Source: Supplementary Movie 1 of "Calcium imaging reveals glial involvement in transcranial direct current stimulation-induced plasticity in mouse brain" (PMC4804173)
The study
The authors made a transgenic mouse line, G7NG817, that expresses the green calcium indicator G-CaMP7 in astrocytes and a subset of cortical neurons. They use it to image cortical activity through the intact skull and to study what transcranial direct current stimulation does to the mouse brain.

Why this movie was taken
It is part of the basic description of the line, before any electrical stimulation. A G7NG817 mouse under urethane (1.7 g/kg, body at 37 °C) is imaged with a fluorescence stereo microscope through a skull treated to make it more transparent. The printed label reads "spontaneous". Left: greyscale view of the cortex. Right: the same field in pseudocolour, probably the relative fluorescence change (ΔF/F; for such recordings the baseline is the mean of the whole recording), lighter blue presumably higher; no colour scale is printed. Signal can come from neurons and astrocytes together. Clock 0 to 20 s; stated acquisition and replay rate 100 Hz. No scale bar; orientation not labelled.

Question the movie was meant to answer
What does spontaneous G-CaMP7 signal across the cortex look like over space and time in an anaesthetised mouse?

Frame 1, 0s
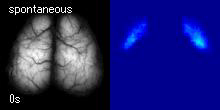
The two cerebral hemispheres lie side by side under the clarified skull, separated by the dark midline, with surface vessels appearing dark because haemoglobin absorbs light. G-CaMP7 brightens when cytosolic calcium rises. In neurons, that follows spiking and synaptic input within fractions of a second; in astrocytes, calcium release from internal stores usually gives slower transients lasting seconds. At this scale each point pools many cells of both types, so time course will be the main clue to the source. In other work, urethane leaves the cortex alternating between active up states and silent down states, often as waves that travel across areas. With no stimulus, this recording probes how such internally generated activity is organised.

At the outset, most of the cortex sits at or below its baseline while both hemispheres show raised signal in matching oblique bands along their outer margins toward the narrower, probably frontal, end. If so, the bands cover frontal and lateral sensorimotor territory. Their mirror symmetry suggests coupling through the corpus callosum or a shared subcortical drive. The bands lie near the dim cortical edge, where slight movement or blood-volume changes can distort ΔF/F, and one frame cannot show whether they are rising, fading or travelling.

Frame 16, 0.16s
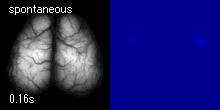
The frontal-lateral calcium signal subsides in both hemispheres together, as the last part of a cortex-wide decline. In the greyscale panel, which has no display floor, fluorescence in the bands falls smoothly from about 5% above the recording's mean to near that mean by 0.16 s. Most other cortex is already below the mean and sinks to roughly 3 to 6% under it at about 0.12 s. The bands shrink in place toward their more lateral ends, with no front moving into neighbouring cortex, so the opening frame probably caught the end of an activation, with frontal-lateral cortex the last to go quiet. By 0.16 s cortex beside the posterior midline has begun to rise again, still too low to appear in pseudocolour.

A fall over about 0.15 s fits neurons ceasing to fire together, perhaps entering a down state, followed by calcium clearance and unbinding from G-CaMP7; astrocyte transients usually last seconds. The uneven steps, with a slight recovery at 0.08 s and only remnants at 0.12 s, come from this smooth decline crossing the display floor with a small field-wide ripple on top, perhaps pulse-related blood volume. Sideways movement of the brain is too small to explain the fall.

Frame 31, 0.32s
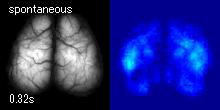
The cortex enters a widespread activation, most likely an up state in which neurons across many areas start firing together. G-CaMP7 fluorescence climbs out of a shared low point at about 0.12 s, so the apparent silence at 0.2 s is a rise still hidden below the display floor. Cortex beside the posterior midline, possibly retrosplenial, is halfway up by about 0.19 s in both hemispheres. Lateral, frontal and posterior cortex follow roughly 0.03 s later, and paired patches medial to the lateral cortex, perhaps limb areas, slightly after that. Lateral cortex, probably whisker somatosensory territory, then rises most through 0.32 s, while the posterior midline levels off by 0.28 s. Areas therefore differ both in when they start and in how strongly they are recruited.

A rise over 0.1 to 0.2 s favours neurons over astrocytes. The mirrored, area-like pattern inside the cortex, with vessels staying in place, makes movement an unlikely cause. The small medial-to-lateral delays could be a fast wave or staggered recruitment; 40 ms steps cannot tell them apart. Callosal or shared thalamic input could synchronise the hemispheres, and these frames cannot separate them.

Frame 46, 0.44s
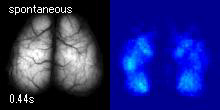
The active state peaks and then narrows, and its balance shifts from sensorimotor toward posterior cortex. Lateral cortex peaks near 0.32 s. At 0.36 s the paired medial patches, probably limb somatosensory areas, reach their own peak while weaker signal fills the frontal and midline regions. By 0.4 s frontal and midline signal has nearly dropped out of the display and lateral cortex has dimmed, more so in one hemisphere. The posterior patches, probably visual cortex, keep rising slightly and reach their maximum at about 0.44 s as the limb patches decline.

Neuronal populations thus reach their peak and leave the up state at different times, visual cortex about 0.1 s after lateral cortex. Discrete patches change strength in place, with no continuous front, which fits sequential recruitment of linked areas better than a smoothly spreading wave. In barbiturate-anaesthetised mice, voltage imaging finds a recurring somatosensory-to-visual wave among a few stereotyped patterns (PMC5401891), which this order resembles.

The unclipped fluorescence falls smoothly from 0.36 s. The sharp drop at 0.4 s and partial return at 0.44 s add a small field-wide ripple, perhaps blood volume pulsing with the heart, so they are not separate neuronal events.

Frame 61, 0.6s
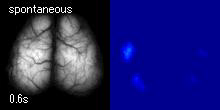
The up state ends area by area, and posterior cortex, probably visual, leaves it last. Between 0.44 and 0.48 s most sensorimotor G-CaMP7 signal sinks below the display floor, leaving a small lateral remnant in one hemisphere. The paired posterior patches hold until 0.52 s and fade by 0.56 s, leaving more visible signal in one hemisphere although the underlying fluorescence is nearly equal on the two sides. This supports later or longer recruitment of visual cortex. The decline itself is gradual over about 0.2 s; a small field-wide ripple and the floor make it look abrupt.

At 0.6 s a second activation starts in lateral cortex, just anterior to the earlier lateral focus and perhaps in face somatosensory cortex. It looks one-sided, with only a very faint counterpart opposite, but greyscale fluorescence turns upward in both hemispheres at this step, by about 1% each. The brighter side simply starts higher, because its lateral cortex never fell back below the mean after the first bout. Limb and posterior midline cortex are still falling, so this is a new local onset rather than a field-wide offset. Its shared timing points again to callosal coupling or common subcortical drive, with a modest difference in level between the sides.

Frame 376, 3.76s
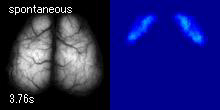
The cortex passes through five activations, each recruiting a different mirrored set of areas. The one that began at 0.6 s is plainly bilateral by 0.64 s, joins lateral to frontal cortex, peaks near 0.9 s at about 11% above the mean in lateral cortex, and is nearly gone by 1.1 s. Brief bouts follow near 1.35 s, from a posterior spot and the posterior midline, and near 2 s in limb and lateral cortex. The frontal-lateral bands then stay active from about 2.1 to 3.2 s, joined from 2.64 s by posterior patches that contract toward their anterior edge.

From that small posterior focus, weaker in one hemisphere, the last activation builds. By 3.36 s posterior cortex, probably visual, and the midline, perhaps retrosplenial, are rising; by 3.52 s signal reaches frontal cortex, and from 3.6 s the bands return as posterior cortex collapses. This back-to-front order suggests spread through corticocortical links, though staggered thalamic drive could look similar. It resembles the visual-to-motor waves seen under barbiturate (PMC5401891).

The bands probably report neurons, perhaps in orofacial sensorimotor cortex. They join the strong lateral-frontal bout, stay up for a second, and change by about 10%; the measured sideways movement could cause less than 1%. Breathing under urethane, at about 2.3 per second in other mice (PMC3728022), would not hold them up that long.

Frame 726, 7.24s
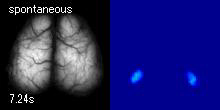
The cortex keeps switching between mirrored sets of areas, then its activity weakens. Bouts near 4.0 and 6.2 s include the frontal-lateral bands. The strongest, near 5.4 s, instead fills posterior, midline and parietal cortex, reaching about 7 to 8% above the mean there while the bands stay below it. A short midline-led bout follows near 5.8 s.

From 6.64 to 6.84 s G-CaMP7 signal appears in paired medial spots, perhaps hindlimb somatosensory or neighbouring parietal cortex. They look isolated, but the greyscale fluorescence rises by a few per cent in midline, limb, lateral and frontal cortex as well. The spots are therefore the strongest part of a weak, widespread activation that otherwise stays below the display floor.

The bands and frontal cortex keep rising and peak at 7.04 s. As they fade, the posterior patches, probably visual cortex, grow on both sides and are at their maximum around 7.2 to 7.24 s. Opposite changes in bands and patches rule out a field-wide offset as the cause, and their overlap at 7.04 to 7.12 s shows that the two patterns are not exclusive. Sequential recruitment of separate areas fits, although low-level spread between them is hidden in pseudocolour. The two sides move together with slightly unequal strength, as expected from callosal coupling or shared subcortical drive.

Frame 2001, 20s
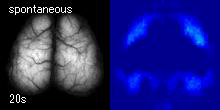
Cortical activity sinks to its lowest level near 7.7 s, then enters its strongest run of up states before quietening again. From 8.5 to 11.7 s bouts peak every 0.6 to 0.8 s. Most start beside the posterior midline, perhaps retrosplenial cortex, then recruit limb and lateral cortex. Lateral cortex, probably whisker territory, reaches about 15% above the mean near 10.9 s. Between 9.3 and 10.2 s activity passes from limb and lateral cortex to posterior cortex and back. From 15.8 to 17.6 s activations run into one another, covering nearly the whole visible cortex at 16.16 s. Average fluorescence also drifts by several per cent over seconds, which could reflect clustered bouts, blood volume or astrocytes.

After a last broad bout at 18.8 s most cortex stays below the mean until a weaker activation starts near 19.6 s. Midline signal rises first, is highest at about 19.72 to 19.8 s, and fades; its flicker in pseudocolour is the fast field-wide ripple. The frontal-lateral bands and posterior patches, probably visual cortex, then grow together up to 20 s while central sensorimotor cortex stays dark, so shared input can recruit both. Faint light behind the posterior midline has been present since about 16.7 s. It is a slow change outside the visible cortex, unlike the brief bouts, though background light may add to the rim-like look.

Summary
Neurons in linked areas of both hemispheres probably fire together in brief up states separated by lows. G-CaMP7 reports the resulting calcium rises, pooled with any from astrocytes. From about 0.12 s the posterior midline leads a bilateral activation; lateral sensorimotor cortex peaks highest, and posterior, probably visual, cortex peaks and quiets last. A second, lateral-frontal bout starts at 0.6 s and is bilateral by 0.64 s. At 3.3 to 3.7 s activity passes from posterior to frontal and then frontal-lateral cortex. The strongest lateral activity comes near 10.9 s, and the longest near-continuous activity at 15.8 to 17.6 s.

About 28 bouts peak across the cortex in 20 s, at irregular intervals of 0.3 to 1.3 s. Along the kymograph line, most of the bouts lasting more than a flicker stay visible for 0.2 to 0.5 s and a few for a second or more. This is near the roughly 1 Hz slow oscillation described under urethane (PMC3728022). The frontal-lateral bands recur throughout and probably also report neurons, because movement is far too small to explain them.

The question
The movie answers it largely for the pattern and only partly for its source. Spontaneous signal consists of brief, irregular bouts in area-like patches, mirrored across the midline, and the set of areas changes between bouts. Pseudocolour shows only fluorescence above about the recording's mean. The greyscale panel shows smoother rises and falls, between about 10% below and 15% above it, so dark frames are not silent and some isolated patches are tips of wider activity. The short bouts favour neurons. In the companion tail-pinch movie the whole cortex instead brightens for about 10 s and fades slowly, as expected if astrocytes contribute, although the movie does not identify the cells. Slow drifts of several per cent here could hide an astrocyte component. Cell source, area identity, true amplitude and any share from blood remain unresolved.

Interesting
1. Recruitment has an average order: the posterior midline leads limb, lateral and frontal cortex by about 0.04 s and the frontal-lateral bands by about 0.12 s. Single bouts can run either way, as from about 9.3 to 10.2 s. Anaesthetised mice show both somatosensory-to-visual and visual-to-motor waves (PMC5401891). I am fairly confident of the order, but not whether it is a travelling wave or staggered drive. Flow maps at a higher frame rate, with local silencing along the path, would test it.

2. The hemispheres are tightly locked, with correlations of about 0.96 to 0.99 and no delay at 40 ms steps. The apparent one-sided patch at 0.6 s is the start of a bilateral bout. Real differences are of strength, clearest in posterior cortex near 9.4 to 9.9 and 16.3 to 16.7 s. My confidence is high for the locking; callosal silencing would test its cause.

3. A steady ripple near 11.4 Hz, of about 0.8%, stripes the longer bouts and causes the abrupt field-wide steps. It is equally large throughout, reappears near 11.5 Hz in the tail-pinch movie, and reaches medial cortex slightly before lateral. A heartbeat-related blood-volume pulse fits better than lamp flicker or a neuronal rhythm. My confidence is moderate, because a faster rhythm could be misread at 40 ms steps. Simultaneous ECG and calcium-independent reflectance would settle it.

